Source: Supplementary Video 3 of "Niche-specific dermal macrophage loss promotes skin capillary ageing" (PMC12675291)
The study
The authors use two-photon microscopy to image the hind paw (plantar) skin of living, anaesthetised mice without surgery. They study the macrophages next to the capillaries of the upper dermis, and blood flow in those capillaries, across ages.

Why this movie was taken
It is part of testing a way to see capillary blood flow without dye. The mouse is a Csf1r-eGFP reporter, so macrophages are green. White is third harmonic signal from red blood cells. Red is rhodamine dextran (70 kDa) injected into the bloodstream; when it was injected relative to the clock is not stated. Blue is not explained in the caption; in the paper's other videos it is second harmonic signal from dermal collagen. Single panel, one field of view. The printed clock runs from 0 to 50 min; the methods give 5-10 min between time points for time-lapses. Mouse age is not stated. Scale bar 50 µm.

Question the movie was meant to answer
Where do the red blood cell signal and the injected dye appear in the capillary segments over time, and how do the two compare?

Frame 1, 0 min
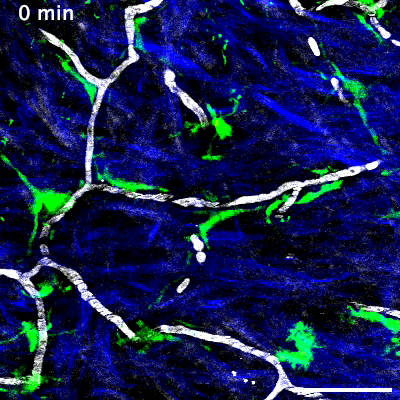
The capillary network of the upper dermis is carrying red blood cells through most of the segments visible here. The red cell columns are only about 3-4 µm across, narrower than a resting mouse red cell, so cells must deform and pass in near single file, delivering oxygen to skin embedded in collagen (probably the fibrous second harmonic signal). Third harmonic signal reports the cells and not the vessel wall, so the tube itself may be slightly wider. It fills branching segments almost continuously, with fine banding that probably reflects individual cells crossing the scan.

Csf1r-eGFP macrophages lie against many of these capillaries, some stretched along the wall, others seated at branch points or reaching processes into the matrix. In other tissues, perivascular macrophages clear debris and support vessels; this frame shows only their proximity.

Red cells report cell passage, whereas 70 kDa dextran reports plasma, which can enter a segment that red cells skip. Comparing them tests whether the label-free signal faithfully marks perfused capillaries. No dextran is evident in the vessels yet, so plasma filling cannot be judged.

Some red cell columns end abruptly or appear as isolated short bodies, including near macrophages. Those capillaries may leave the imaged depth, contain a plasma gap, or be obstructed. One frame cannot separate these, nor measure flow speed.

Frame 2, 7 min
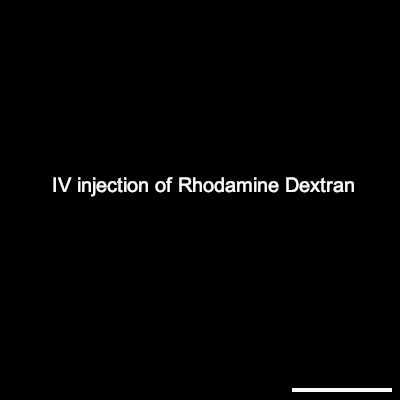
The mouse now receives rhodamine dextran into its bloodstream, but this card shows no tissue, so nothing can be said about how red cells, capillaries or macrophages behaved over the interval. The card carries no clock, so the 7 min label gives only its place in the playback and does not date the injection.

It does sharpen one earlier reading: the 0 min vessels lacked dextran because it had not yet been injected. That frame is therefore a dye-free baseline, with the red cell signal arising without any plasma label.

In mice, blood recirculates within seconds, so dye should mix through the plasma well before the next 5-10 min time point. The continuous endothelium of skin capillaries generally holds back most 70 kDa dextran, at least at first, although perivascular macrophages of mouse ear skin have been seen taking a much larger dextran (2 MDa) out of the blood over hours (PMC4961461). Dextran bridging the earlier breaks in the red cell columns would point to plasma gaps; absence of both signals would fit an obstruction or a vessel leaving the imaged depth.

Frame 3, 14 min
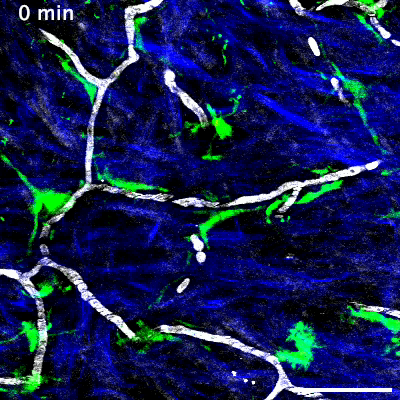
The tissue has not moved on: this is the 0 min image shown again, identical to the first view in every cell and vessel, so it adds no new time point. It still shows the dye-free state, with only red cells reporting the network, and its clock marks the start of the dye test. Sameness here says nothing about whether red cells or macrophages were stable.

Red cells pack the branching capillaries, with close transverse bands in several segments. Below the central capillary, two touching bodies, about 9 and 5 µm long, and a separate elongated one, about 9 µm long and 3 µm wide, lie roughly in line. Those sizes suit single or paired mouse red cells, some stretched by a narrow lumen, so they probably mark a sparsely filled capillary whose plasma is unseen.

Two other breaks sit beside macrophages: a short column ends at a branched cell, and another macrophage occupies the roughly 12 µm gap between two lower columns. Whether those gaps contain plasma is the test dextran must settle; proximity alone does not show that macrophages block or reopen them.

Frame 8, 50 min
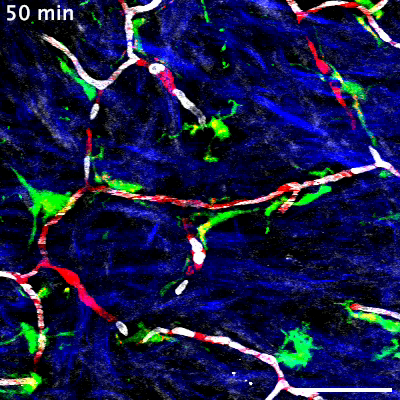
Dextran reached the plasma throughout the network by the 10 min view and stays there to 50 min, alternating with red cells in the central capillary. It also joins the short, once-isolated red cell column to its upper branch point and the paired bodies to the central capillary, so these breaks held lumen without detectable red cells.

Red cell supply falls in two branches. The lower-left diagonal, packed at 0 min, is about three-quarters plasma by 10 min and stays so; from 20 min one cell-sized body sits still at its far end, suggesting little or no flow. The left vertical segment empties gradually, to less than half cell-filled by 40 min. Uneven splitting of cells at branches, weak inflow or a block could cause this.

The gap beside the lower macrophage changes too. At 10 min a dextran-filled lumen crosses that cell to within about 1 µm of the diagonal's tip; from 20 min they stand at least 5 µm apart. The paired bodies stay within about 3 µm, with changing shapes, and the single one within about 1 µm: probably stalled cells.

Dextran also collects as spots inside several macrophages. It rises view by view from none to about a tenth of their area away from the lumens, while GFP stays constant and some neighbours stay free of dye. That fits uptake of tracer, as dermal perivascular macrophages do elsewhere (PMC4961461).

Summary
Red cells squeeze near single file through dermal capillaries in columns about 3-4 µm across, and plasma fills the spaces between them. At 0 min, third harmonic signal shows red cells packing most segments, with a few short or isolated columns. The second 0 min view is the same image repeated. It precedes dextran, so the red cell signal needs no dye. The injection card gives no exact injection time.

By 10 min, dextran marks plasma across the network, and it remains to 50 min. Red cells are redistributed meanwhile. The lower-left diagonal capillary is already about three-quarters plasma at 10 min and stays so, with one stationary cell-sized body at its end from 20 min. The left vertical capillary loses cells gradually, from packed at 0-10 min to less than half filled at 40-50 min. Plasma also joins a once-isolated column to its upper branch point. Uneven splitting of cells at branches could drive these changes, but the still body in the diagonal suggests slow or stopped flow there.

Csf1r-eGFP macrophages kept their positions beside the vessels, with modest process remodelling, and several gained dextran spots. The movie does not show whether they influence flow.

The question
Largely answered for location. The baseline shows red cell signal before dye, and five views from 10 to 50 min show both signals along largely the same capillaries. They alternate or mix within a lumen, as expected for cells and plasma. Dextran also reveals stretches that lack red cells, notably the lower-left diagonal, the link from the central capillary to the paired bodies, and a tapering upper-right segment that held short cell bodies at 0 min and gains and loses cells later. Red cell signal therefore marks cell-carrying vessels, but it can miss plasma-only lumen, in the diagonal for at least 40 min.

Dextran does not prove flow, because it can diffuse into slow or stalled segments, and a column full of red cells need not be moving. With one view every 10 min, speed, direction and what happens between views remain unresolved.

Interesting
1. The paired bodies below the central capillary stay within about 3 µm over all six time points, and the single one beyond them within about 1 µm. Dextran surrounds the pair and touches the near end of the single body at 20 min. They are probably stalled red cells; fairly likely, though replacement at a fixed narrow spot is possible. Fast line scans through them would decide.

2. The lower gap beside a macrophage is not fixed. It measured about 12 µm between red cell columns at 0 min, was nearly closed by a dextran-filled lumen crossing the macrophage at 10 min, and was at least 5 µm wide from 20 min on. A connection that opens and shuts, a plug of unlabelled cells, or a vessel dipping out of the imaged depth could explain this; low to moderate confidence. Deeper stacks with an endothelial label, then local macrophage ablation, would test these.

3. Dextran spots build up steadily inside several macrophages, including the branched cell at the short column's end, reaching about a tenth of the macrophage area away from the lumens by 50 min. GFP and tissue background stay level and some macrophages remain free of dye, which argues against spillover, autofluorescence or general leak. Uptake is likely; in mouse ear skin, perivascular macrophages take dextran directly from the blood (PMC4961461). Optical sections and imaging after plasma clearance would show whether it is taken from the lumen or after escape.

